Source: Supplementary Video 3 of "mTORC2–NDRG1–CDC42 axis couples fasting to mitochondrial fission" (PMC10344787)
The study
The authors ask how fasting and lipid supply affect mitochondria in mouse liver and cultured cells, and whether the nutrient-responsive kinase complex mTORC2 (which contains the protein RICTOR) plays a part in mitochondrial dynamics.

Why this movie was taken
It is the control for live imaging of cells in which Rictor or Dnm1l (which encodes DRP1) is silenced. NIH3T3 mouse fibroblasts were transfected with scrambled siRNA (siControl), then kept in serum-free medium for 30 min with MitoTracker Green, which labels mitochondria (green), washed, and imaged in phenol red-free medium. Single panel, one confocal plane, 63x objective. The methods give one frame per 13 s for single-channel imaging, over 10 min; this file has only 12 frames, so it may be an excerpt, and its exact timing is unsure. No clock or scale bar is seen in the supplied frames. A thin yellow box marks a region; its purpose is not stated, but it is probably the area enlarged in the figure.

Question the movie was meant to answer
How do the shape, number and connections of individual mitochondria behave over time in a control cell, including inside the box?

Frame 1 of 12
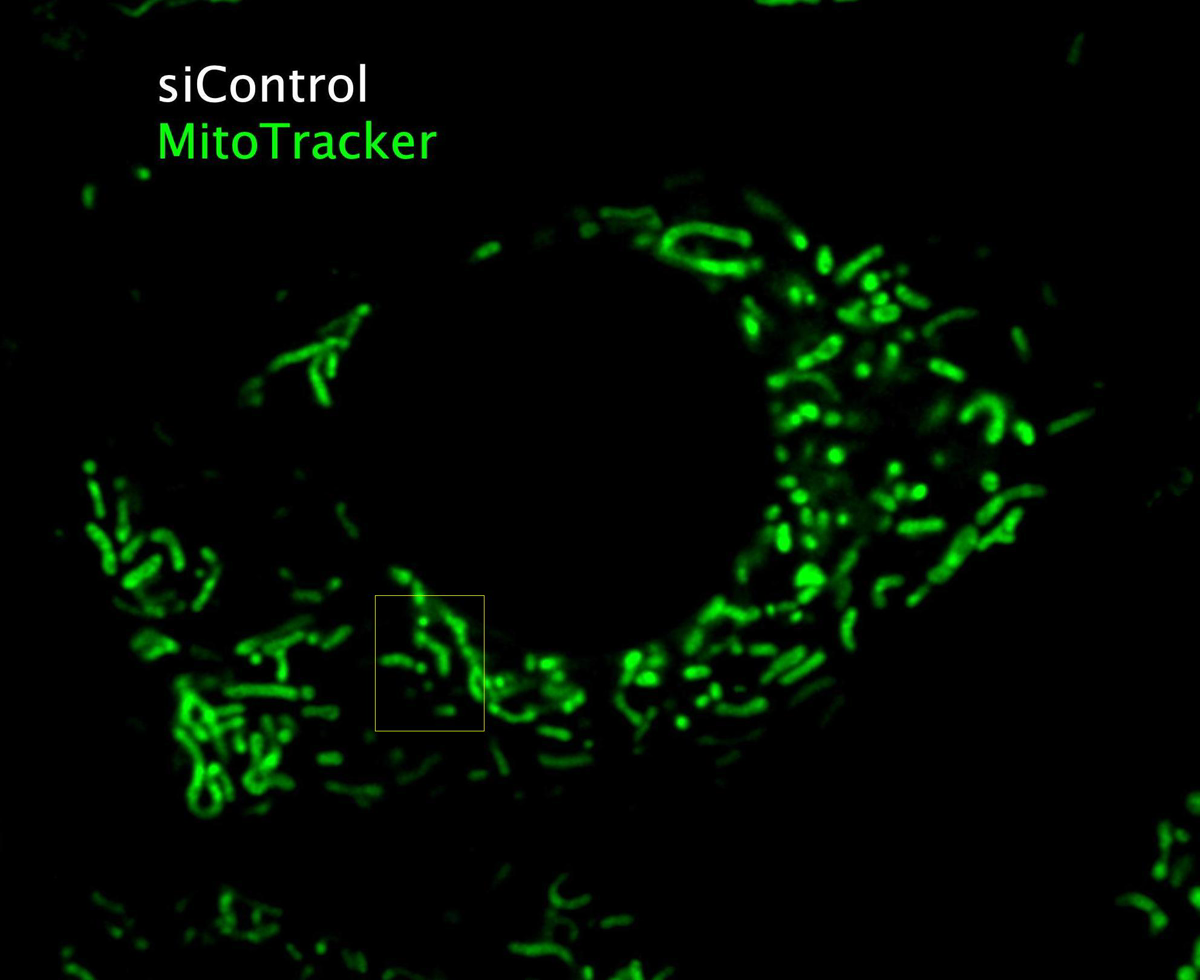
This control fibroblast keeps its mitochondria as a population of separate, mostly short organelles packed around the nucleus, the large unlabelled area they encircle. MitoTracker Green marks their matrix, so it reports shape and position more than activity. In mammalian cells, mitochondrial shape reflects a balance: DRP1 assembles on the outer membrane and constricts it, often where ER tubules cross, while mitofusins and OPA1 join outer and inner membranes. Motors move the organelles along microtubules, bringing ends together or pulling them apart. With scrambled siRNA, RICTOR and DRP1 should both remain, so this cell sets the baseline for asking whether mTORC2 supports fission.

At this moment, rods and dots crowd one side of the nucleus, while longer, curved or apparently branched mitochondria lie on the opposite side and along the nuclear edge. In the box, a long, beaded mitochondrion runs beside the nucleus near shorter rods and dots; its narrow points could be future division sites or simply bends. Such a mixed population fits active fission, but one frame cannot show division, and in a single confocal plane some dots are probably tubules cut end-on. The serum-free loading may also have shifted the balance.

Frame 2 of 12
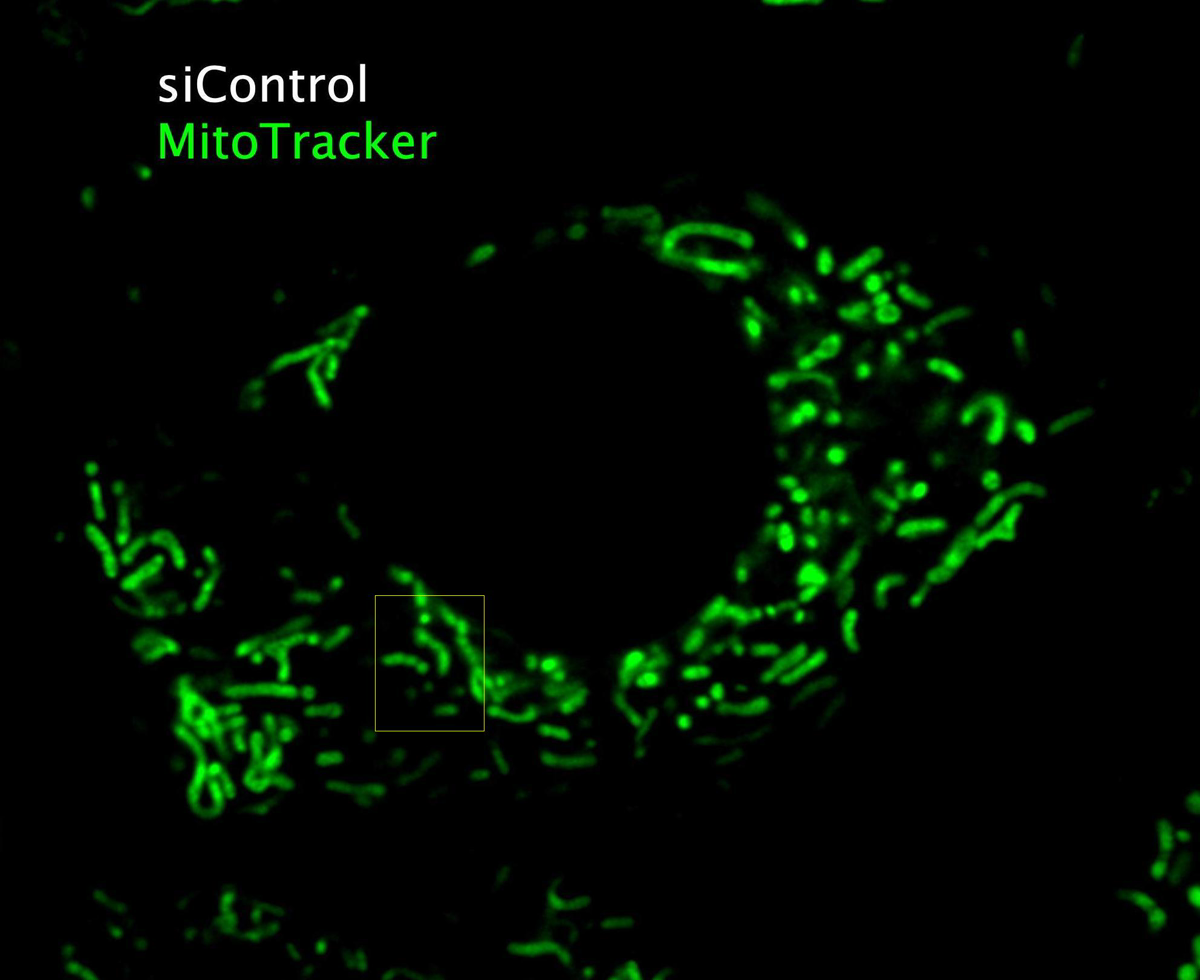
Over this interval the control cell mostly holds its mitochondria in place: nearly every rod, hook and branched form can be matched to its earlier self, with only small shifts and bends. Most of these organelles are probably held by the cytoskeleton and by contacts with other organelles, while a few are being repositioned.

The clearest changes are at mitochondrial ends. In the box, the short rod away from the nucleus now reaches the dot that lay just beyond its tip, making one curved outline with only a shallow notch. At the nuclear edge on the crowded side, a rod's end comes closer to a row of small beads leading toward a bright neighbour, though a dim gap still separates them. The first could be early fusion, but it could equally be docking without membrane merger, or a thin link moving into the focal plane. MitoTracker Green fills each matrix but cannot show whether two matrices mix, so lasting shared movement would be better evidence. No division is clear yet, including along the beaded mitochondrion in the box.

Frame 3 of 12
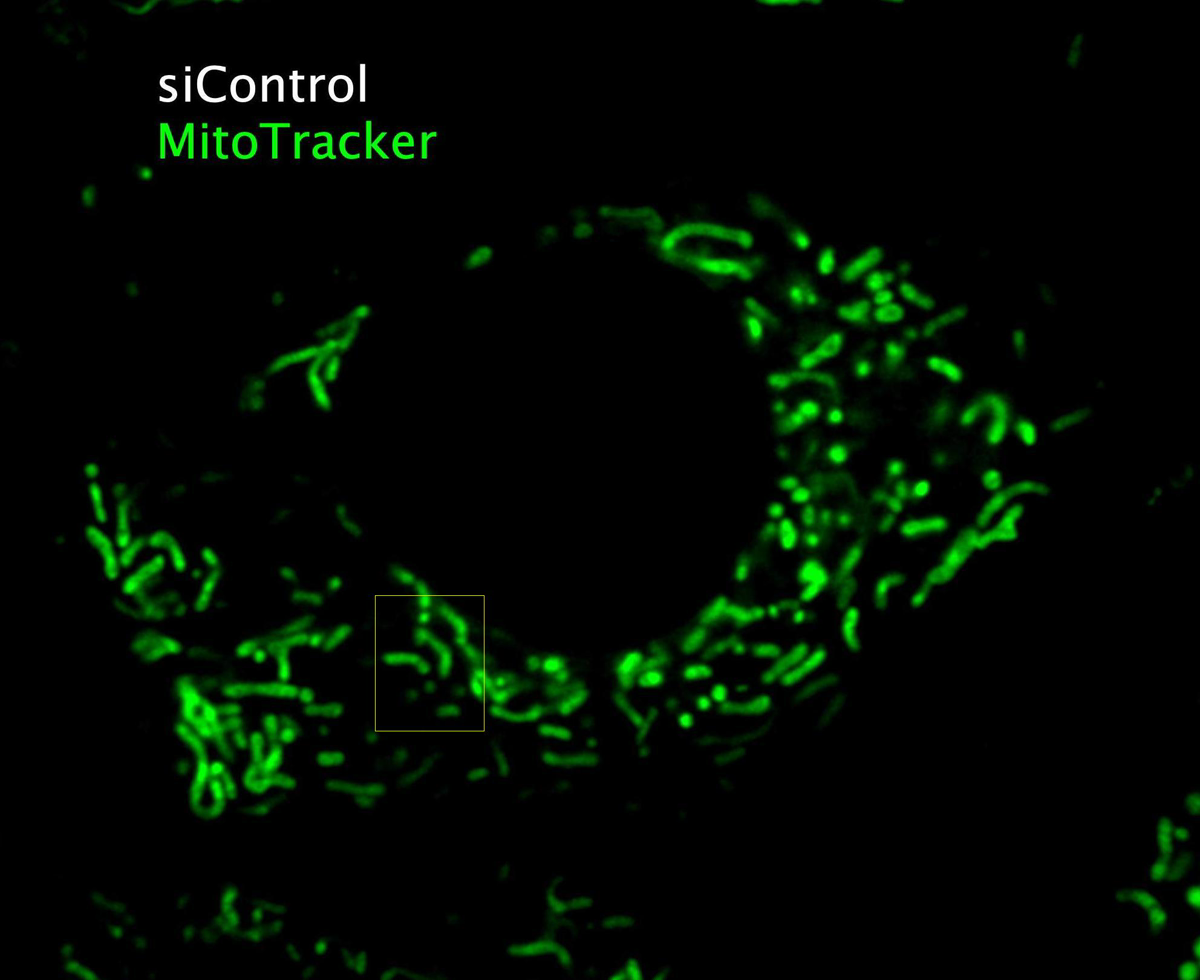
The control cell still holds most mitochondria in place, while the long beaded mitochondrion in the box thins without parting. A stretch toward its lower end, beside the nucleus, has dimmed to roughly half the brightness on either side, but signal still runs through it. DRP1-driven constriction could produce such a narrowing, although the stretch could also have dipped slightly out of the single focal plane. A true gap, lasting separation, or the two parts moving independently would be needed to call it fission.

The short curved rod nearby is joined more evenly to its former neighbouring dot, which modestly supports a stable contact or fusion. On the less crowded side, the bead at the end of a long rod has tipped down to touch a short rod below it, another encounter. On the crowded side, the beads beyond the nuclear-edge rod remain distinct, so a fused tubule there is no more certain than before. Farther out, a ring-like mitochondrion has flattened into an oval, probably by tilting or bending, since its neighbours barely moved.

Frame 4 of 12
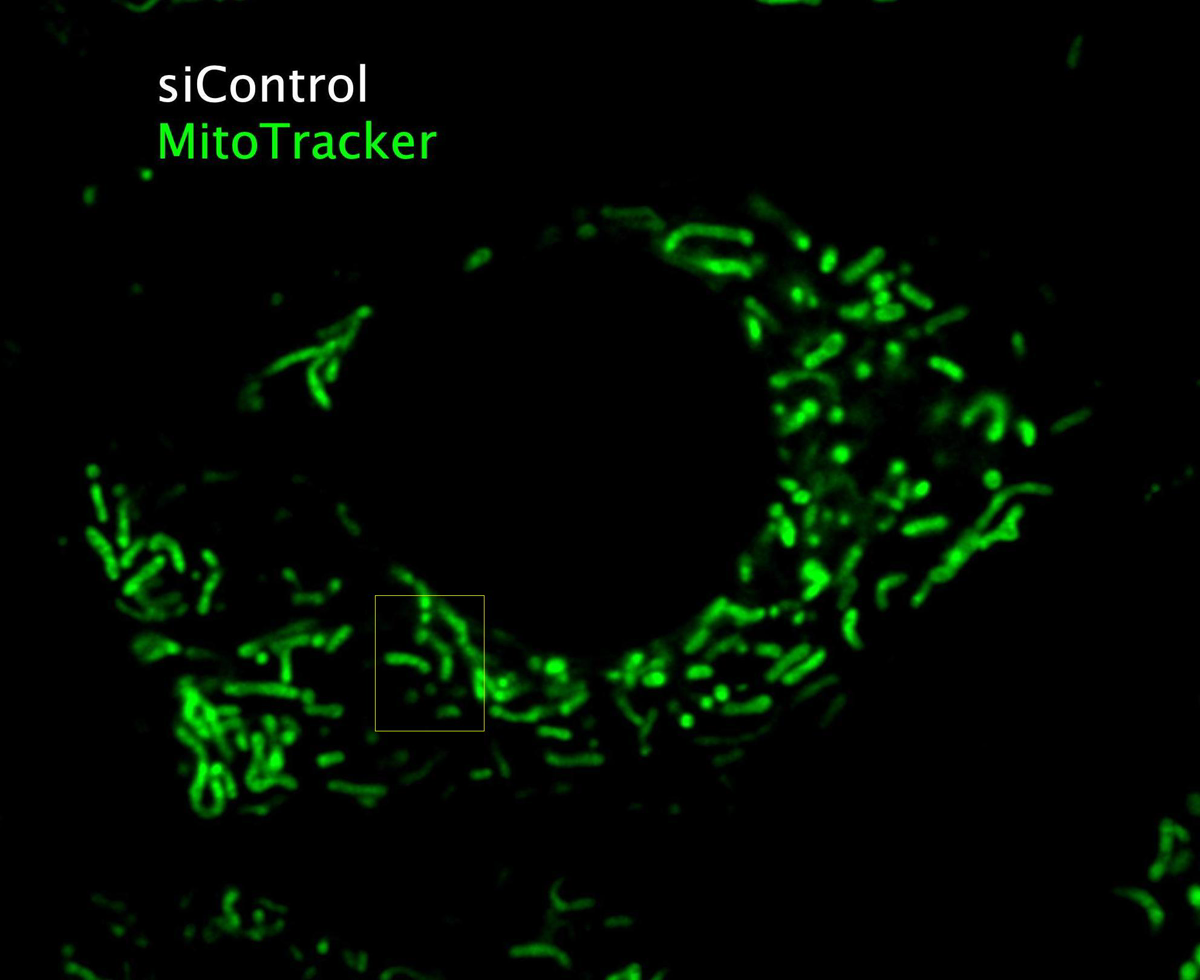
The control cell begins to constrict one mitochondrion in the box while most others stay anchored. The curved mitochondrion just inside the long one, until now a smooth arc with a rounded upper end, has thinned in its middle to about half the brightness of its ends, leaving a brighter short piece at its lower end. In mammalian cells, ER tubules can narrow a mitochondrion before DRP1 assembles there [PMC6056715], so this is a plausible future division site, although a bend out of the single focal plane would also dim it.

The long mitochondrion can still be traced past its narrowed stretch and its two parts have not moved apart, so the possible division there is weaker; a constriction can persist or relax without scission. The short curved rod keeps its joined outline, which favours a stable connection without proving fusion.

Beneath the nucleus, a thick, bright mitochondrion has given way to smaller beads and a thin extension along the nuclear edge. Fission could produce this, but so could motor-driven stretching or overlapping mitochondria sliding apart. On the crowded side, the rod's neighbouring beads remain distinct.

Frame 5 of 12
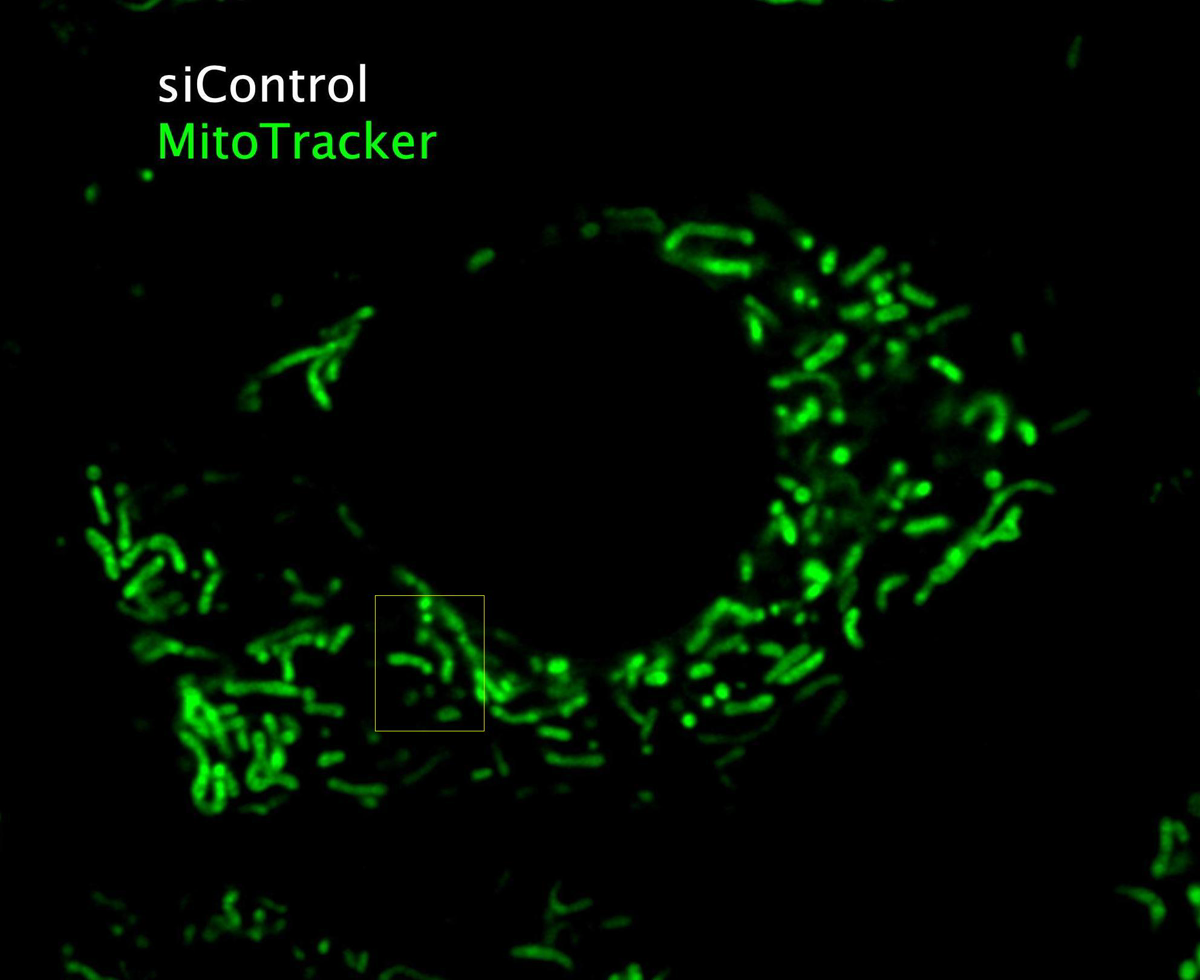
The control cell keeps its mitochondria largely anchored, but the constriction in the curved mitochondrion of the box deepens: its middle is now at about 40% of the brightness of its ends, and the lower piece stands out as a short rod. A narrowing that progresses over two intervals fits a developing fission site better than a random bend, though the thin link is still visible. The long mitochondrion beside it remains traceable and the short curved rod keeps its joined outline.

At the lower nuclear edge on the crowded side, the angled rod is now nearly continuous at its inner end with a shorter rod that had lain beyond a dim notch. This could be end-to-end fusion, with mitofusins and then OPA1 merging the membranes, but touching ends would look the same. The bulge at the rod's other end stays apart from the neighbouring beads.

At the upper edge of the crowded side, a mitochondrion that ran as a dim tube into a bright tip has lost the visible link, leaving a fainter body and a separate dot that barely moved. Fission near one end could produce this, but the body dimmed too, so the tube more likely tilted out of the focal plane. Faint rods appearing beside brighter ones deeper in the region probably also reflect movement in depth.

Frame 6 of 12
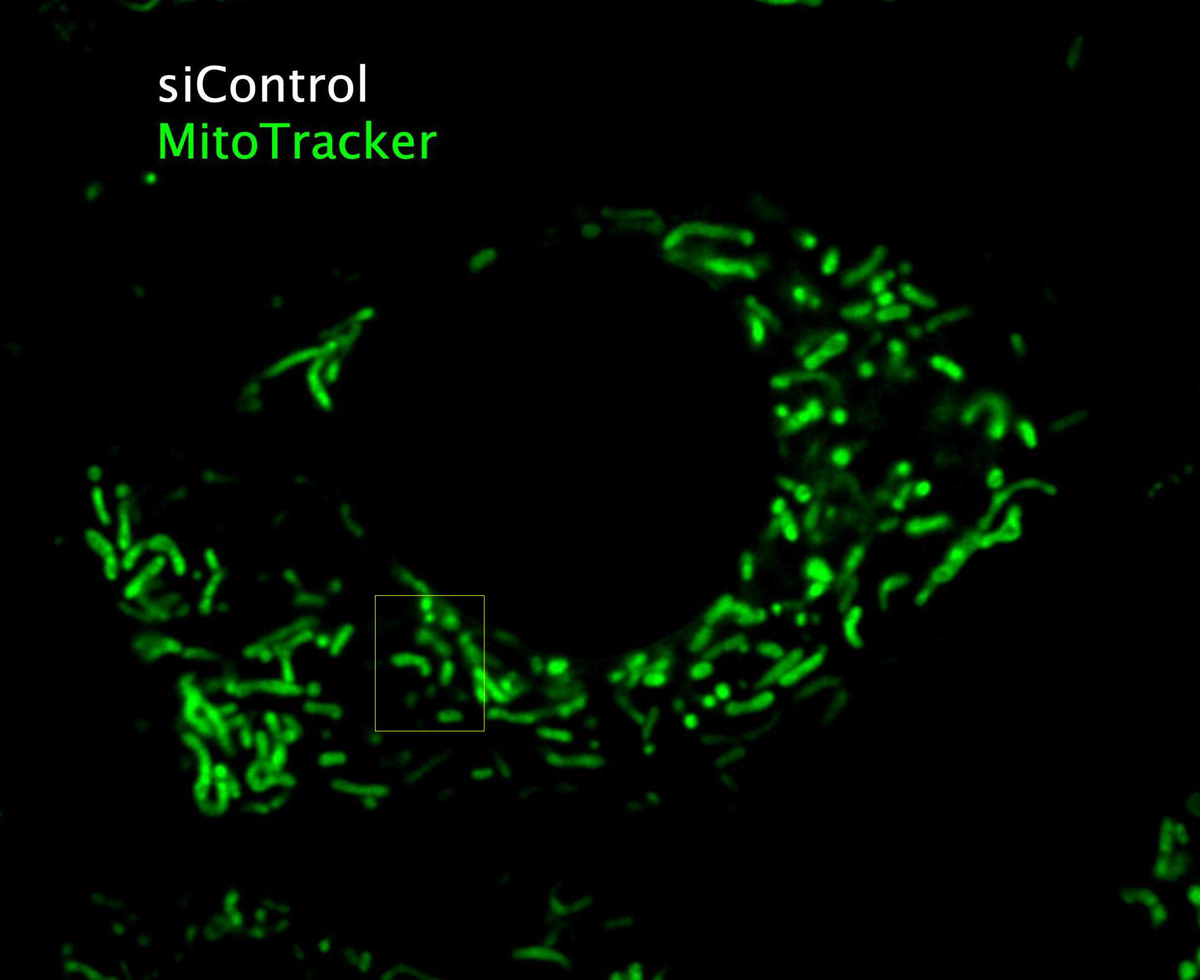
The control cell now gives its best evidence so far for mitochondrial division, in the box. The curved mitochondrion whose middle had been thinning is now almost two pieces, a rounded upper part and a short lower rod, joined at most by a dim bridge. Its gradual narrowing at one place is what a DRP1 constriction approaching scission would look like.

The long mitochondrion beside the nucleus changes more abruptly: a gap opens at its upper bend within one interval, leaving a compact upper piece and a separate lower segment. This lies well above the stretch that had thinned earlier, so that earlier narrowing did not mark the break. DRP1 could have cut here too, but the sudden loss fits a link dipping out of the single focal plane equally well; both gaps need to persist.

The short curved rod nearby keeps its joined outline. On the less crowded side, the bead at the end of the long rod has swung away from the short rod it touched, so that contact was a passing one. On the crowded side, most rods and dots hold position, and the nuclear-edge rod keeps its end bulge without merging with the beads.

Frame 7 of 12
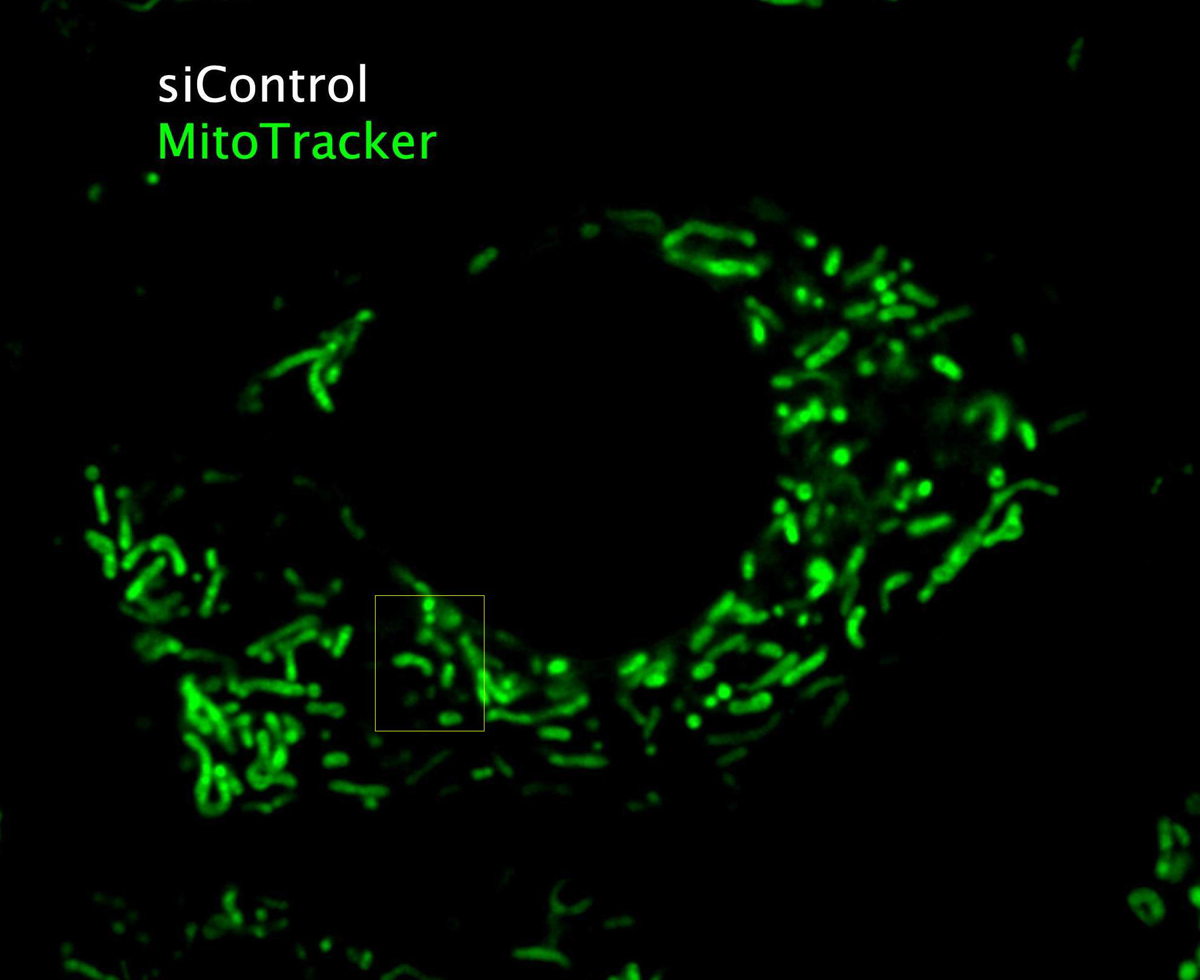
The control cell keeps both gaps in the box, and the one in the curved mitochondrion deepens: signal between its upper part and the short lower rod is now less than a fifth of that in the pieces. Progressive loss at one spot over several frames strengthens the case for fission there. The long mitochondrion's upper piece and lower segment also stay apart, which modestly supports division, but its upper piece is blurring, so movement in depth remains likely. The short curved rod nearby keeps its joined outline.

On the crowded side, a thin, tapering tail from one rod now reaches a small dot beyond it, and at the lower nuclear edge a small dot and its neighbour form one short rod. Either could be fusion, docking or overlap. Two dim rods that meet at an angle below the main cluster remain separate, as they have been.

In an adjacent cell, a hooked mitochondrion now appears as a closed ring. Its ends may have met and perhaps fused, or a cup-shaped organelle may have tilted; in other cells, rings can accompany stress, but one ring does not show that here.

